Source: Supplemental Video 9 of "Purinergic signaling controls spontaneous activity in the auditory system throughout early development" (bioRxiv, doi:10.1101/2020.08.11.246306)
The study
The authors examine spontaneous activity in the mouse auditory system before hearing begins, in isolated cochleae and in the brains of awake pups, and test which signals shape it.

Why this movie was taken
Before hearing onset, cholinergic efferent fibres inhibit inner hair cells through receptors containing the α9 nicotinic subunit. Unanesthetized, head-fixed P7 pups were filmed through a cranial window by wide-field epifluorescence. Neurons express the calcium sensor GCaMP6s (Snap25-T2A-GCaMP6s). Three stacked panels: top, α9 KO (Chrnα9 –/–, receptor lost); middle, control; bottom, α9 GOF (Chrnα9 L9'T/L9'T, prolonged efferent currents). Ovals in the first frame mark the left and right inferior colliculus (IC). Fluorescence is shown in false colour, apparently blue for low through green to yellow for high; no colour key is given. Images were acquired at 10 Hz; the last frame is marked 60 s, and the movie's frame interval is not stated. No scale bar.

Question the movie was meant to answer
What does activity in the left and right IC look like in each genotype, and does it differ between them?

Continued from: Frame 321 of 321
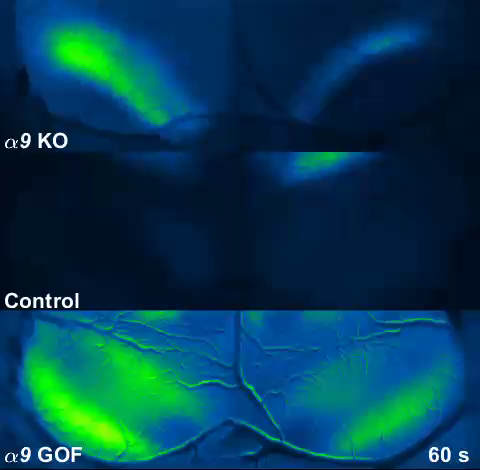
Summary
Before hearing, supporting cells, hair cells and spiral ganglion neurons generate bursts that cross mainly to the opposite IC (other work). Tonotopic wiring turns each burst into oblique GCaMP6s bands. Efferent acetylcholine normally inhibits hair cells through α9 receptors and SK2 channels.

After a held title image, all three pups showed repeated bursts. KO drive often alternated between ears: right-dominant at 10–11 s, left near 35 s, right at 38 s, left just after right at 40 s, left at 58 s. It also gave matched bands at 8 and 52 s. Control activity mixed one-sided bursts (left at 13 s, right at 28 s, left at 49 s) with bilateral ones (24, 36–37 s), separated by silence. GOF neurons were not silenced. They often fired on both sides in step, at 15, 27–29 and 49 s, with mirror-image bands near 41–45 and 53–57 s, although sides also peaked or faded separately. Field-wide brightening from 5 to 14 s, at 35–37 s and from 49 s, and a brain shift at 15 s that took about 20 s to relax, complicate GOF amplitudes.

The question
The movie answers this partly. All genotypes produce banded IC events, so α9 receptors are not required for bursting. The GOF pup stands out: its two ICs were most alike (left-right correlation about 0.84, against 0.47 in the KO and 0.39 in the control) and its events were more compound (frames 97, 165, 300). Part of this is field-wide signal and saturation: with the field-wide stretches left out and surrounding signal accounted for, no positive link remains.

KO and control do not separate here. The control was at least as one-sided as the KO, and the paper's normal P7 pup in Supplemental Video 8 had a left-right correlation of about 0.57, only slightly above the KO's. In other work, with many pups, losing α9 or α10 does reduce bilateral correlation, and efferents reach both cochleae (PMC8079389). With one minute and apparently one pup per genotype, this movie cannot establish differences in rate, duration, amplitude or coupling.

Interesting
1. GOF activity switches between flanking band pairs and single stripes on both sides (frames 300, 321). IC bands are known to be single or dual depending on future frequency, because the tonotopic map reverses (PMC8079389), so different cochlear regions are probably firing in turn. The switching is clear; this cause is likely. Map tones in older mice, or stimulate defined cochlear sites in pups while imaging the IC.

2. GOF rostral and midline tissue brightens widely while IC bands brighten least (13 and 35 s; frames 90, 199). At 35 s the brain shifts in the same frame; at 13 s it does not. The normal P7 pup in Supplemental Video 8 does the same at 28 s, so it is not a GOF trait. Arousal or twitches might recruit midbrain neurons while largely sparing the IC, or movement may create the signal. Confidence is low. Combine a calcium-independent reference signal, body video and electrical recording.

3. Rostral patches outlast or move independently of IC bursts, as in the control at 60 s (frame 321) and GOF at 25–26 and 32–34 s. They probably reflect retinal waves in superior colliculus, suggesting visual and auditory pathways mature on separate schedules. Independence is fairly convincing; the retinal source is inferred. Block retinal waves, then test whether patches disappear while IC bands persist.

